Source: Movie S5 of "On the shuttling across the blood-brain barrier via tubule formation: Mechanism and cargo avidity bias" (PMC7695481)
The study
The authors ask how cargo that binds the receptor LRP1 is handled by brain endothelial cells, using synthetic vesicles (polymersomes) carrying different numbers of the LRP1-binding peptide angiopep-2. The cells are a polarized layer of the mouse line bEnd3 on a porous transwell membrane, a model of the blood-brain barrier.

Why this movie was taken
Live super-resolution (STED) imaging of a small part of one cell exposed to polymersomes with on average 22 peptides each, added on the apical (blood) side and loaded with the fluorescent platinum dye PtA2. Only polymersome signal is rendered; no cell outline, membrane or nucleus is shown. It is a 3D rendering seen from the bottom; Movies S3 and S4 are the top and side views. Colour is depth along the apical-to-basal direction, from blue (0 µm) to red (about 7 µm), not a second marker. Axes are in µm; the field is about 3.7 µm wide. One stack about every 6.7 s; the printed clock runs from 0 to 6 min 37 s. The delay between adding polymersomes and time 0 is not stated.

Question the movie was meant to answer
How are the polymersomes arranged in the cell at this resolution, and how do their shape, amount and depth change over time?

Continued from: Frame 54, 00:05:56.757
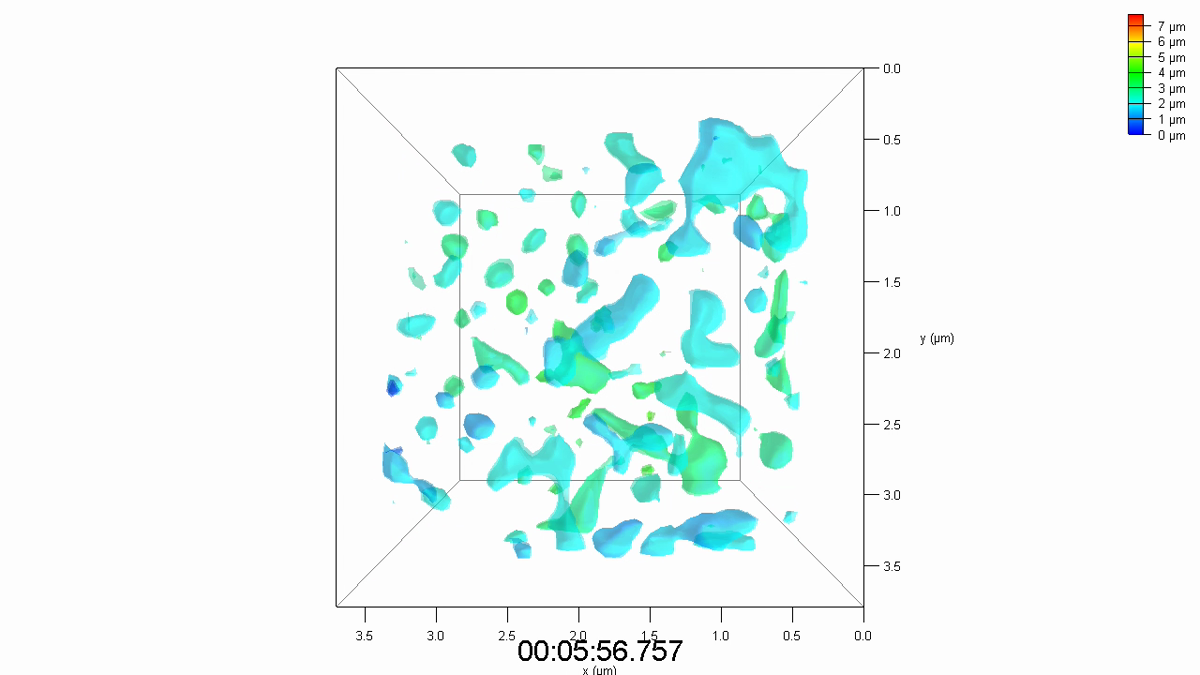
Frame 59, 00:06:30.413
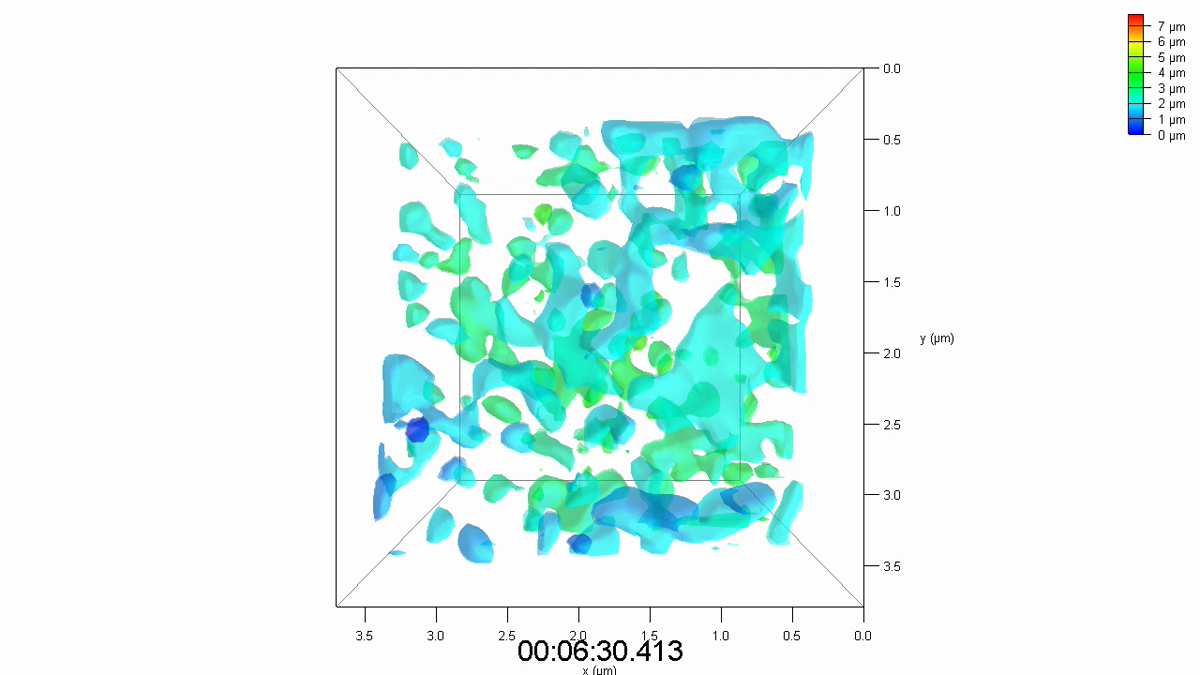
The cell's cargo network thins further by 6 min 3 s, then rebuilds over about 27 s, pausing for one stack at 6 min 24 s before the largest gain. A branching strand over 1 µm long crosses the centre at about 2 µm by 6 min 17 s, gives way to rods and compact bodies one stack later, then to a dense mesh. It fits a branched tubular carrier, although neighbouring vesicles joined by rendering could look alike. The two sheets, now near 2 and 3 µm, are again distinct while cargo is sparse.

The central rod leaves only a small body within one interval. The strip at 1 to 2 µm near one margin holds cargo in every stack and follows the general fall and recovery, so its place lasts, whether as an accumulation site or a brighter region. Single bodies near 0 µm in the last two stacks cannot be taken as one carrier.

Cargo still occupies mainly 1 to 4 µm, without steady depletion. At similar density, however, its average lies about 0.3 µm nearer the presumed basal face than in the first two minutes, and both sheets have shifted that way. Slow focus or sample drift could do this as readily as transport, and release remains undemonstrated.

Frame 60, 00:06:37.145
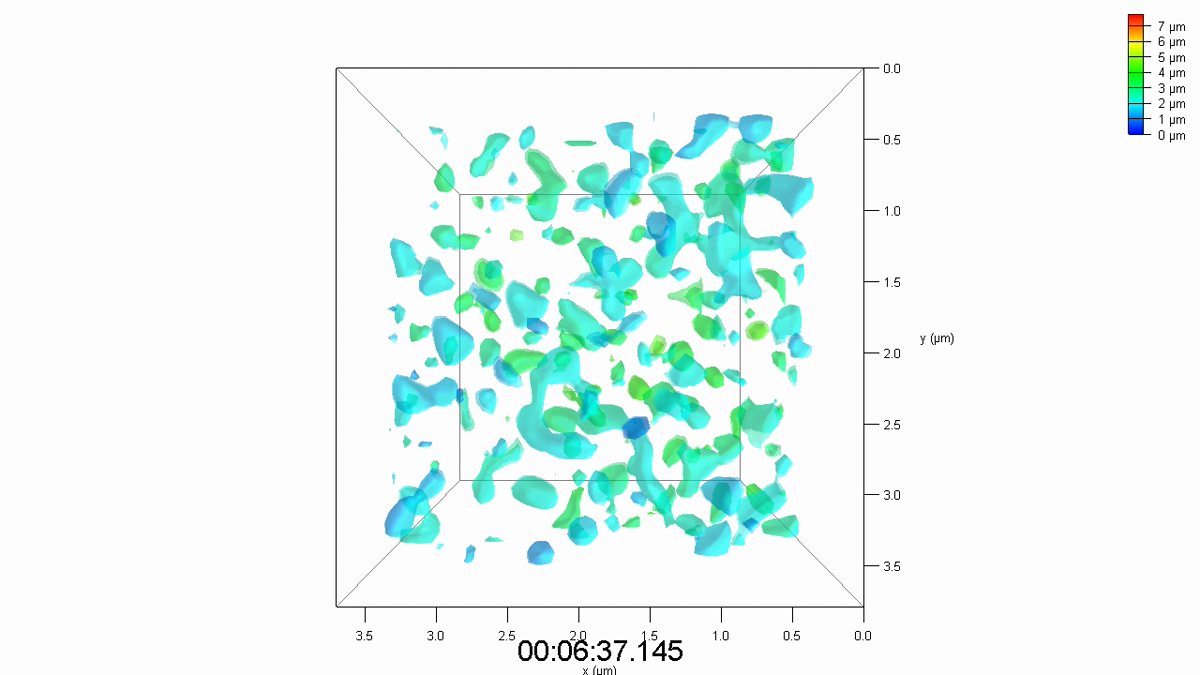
The cell's cargo network breaks down again in the final 6.7 s: broad sheets at 2 to 4 µm give way to rods, branched pieces and compact bodies. Loss throughout these depths without basal enrichment again fits falling detected signal better than export. Cargo along the margins at 1 to 2 µm also fragments, so it too is vulnerable to this decline.

Near the centre, a hooked body at about 2 to 3 µm, over 1 µm along its curve and roughly 0.2 µm wide, partly crosses a former gap. It fits cargo packed in a curved tubule, but one stack cannot exclude aligned vesicles.

The bodies closest to 0 µm are lost or replaced elsewhere. Across the movie, the cell repeatedly shows elongated, branching cargo at 1 to 4 µm, concentrated in two sheets, while individual bodies are replaced almost completely from one stack to the next. This supports tubular packing without proving it, and argues against structures that keep their shape for longer than a few seconds. The cargo as a whole ends about 0.3 µm nearer the presumed basal face, which slow drift could explain, and no release is seen.

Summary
Brain endothelial cells must carry large cargo through their cytoplasm because tight junctions seal the gaps between them. LRP1 binds angiopep-2, and a polymersome with about 22 peptides can engage several receptors, which in related work biases cargo toward syndapin-2 tubules or lysosome-bound vesicles (PMC8882007). Here the cell is already loaded at 0:00, with cargo mostly at 1.5 to 4.5 µm in a branching, porous mesh. Visible cargo then falls and recovers repeatedly: it is sparse near 0:47, 2:21 to 2:28, 3:35 and 4:29, and dense near 1:07, 2:55, 4:49 and 6:30. When it thins, curved rods and branched bodies about 0.2 µm wide appear (2:01, 6:37), and the cargo proves to lie in two sheets, near 2.0 and 3.2 to 3.5 µm (0:13, 2:28, 4:29). The main depths change together, so fluctuating detected signal probably explains most of this. Individual bodies can hardly be matched between stacks. Compact bodies near 0 µm, the presumed basal side, come and go together with a similar fringe beyond 4.5 µm (0:00, 4:49 to 5:03), without lasting accumulation.

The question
Partly. Arrangement is answered best: cargo repeatedly forms elongated, curved and branching assemblies, clearest as separate bodies at 2:01 and 6:37 and as a mesh at 0:00 and 4:42, concentrated in two sheets. This fits polymersomes packed in tubular carriers, but without a membrane marker, aligned vesicles merged by rendering remain possible. Shape turns over almost completely within each 6.7 s stack, barely less than between unrelated stacks, so gathering, fusion and fission cannot be followed. Visible amount swings widely without steady depletion, and true cargo change cannot be separated from signal change. Depth stays mainly at 1 to 4 µm, but at similar density the average moves from about 2.7 to 2.5 µm, toward the presumed basal face. Slow focus or sample drift could cause this. The movie shows no release, and transport outside these minutes cannot be excluded.

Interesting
1. Cargo disappears and returns across most depths, repeatedly and irregularly, while its individual bodies are redrawn each time. Focus or threshold fluctuation best explains the shared swings, with moderate confidence; the redrawing could be real movement, since 0.2 µm in 6.7 s needs only 0.03 µm/s, or noise in dim signal. Fixed cells and an inert reference dye in the same volume, analysed from raw intensities, plus faster stacks, would separate them.

2. Cargo lies in two sheets about 1.3 µm apart, and keeps returning to certain places, including a strip at 1 to 2 µm along one margin (2:01, 4:42). The sheets may follow two surfaces of a thin cell, and the strip may be an accumulation site, although the volume edge cuts it and it could simply be brighter. Confidence is moderate for the sheets and low for the cause. A wider field with membrane, LRP1 and endosome markers would test this, and would show whether tubules bridge the sheets.

3. The cargo drifts about 0.3 µm toward the presumed basal face, both sheets moving that way. It could be slow transport or instrument drift; I favour drift, with low confidence. Compact bodies near 0 µm do not settle it, because the opposite edge is equally compact and appears at the same moments (4:49). Fiducial beads on the support with a basal-membrane label, or collection of basal medium, could test delivery.

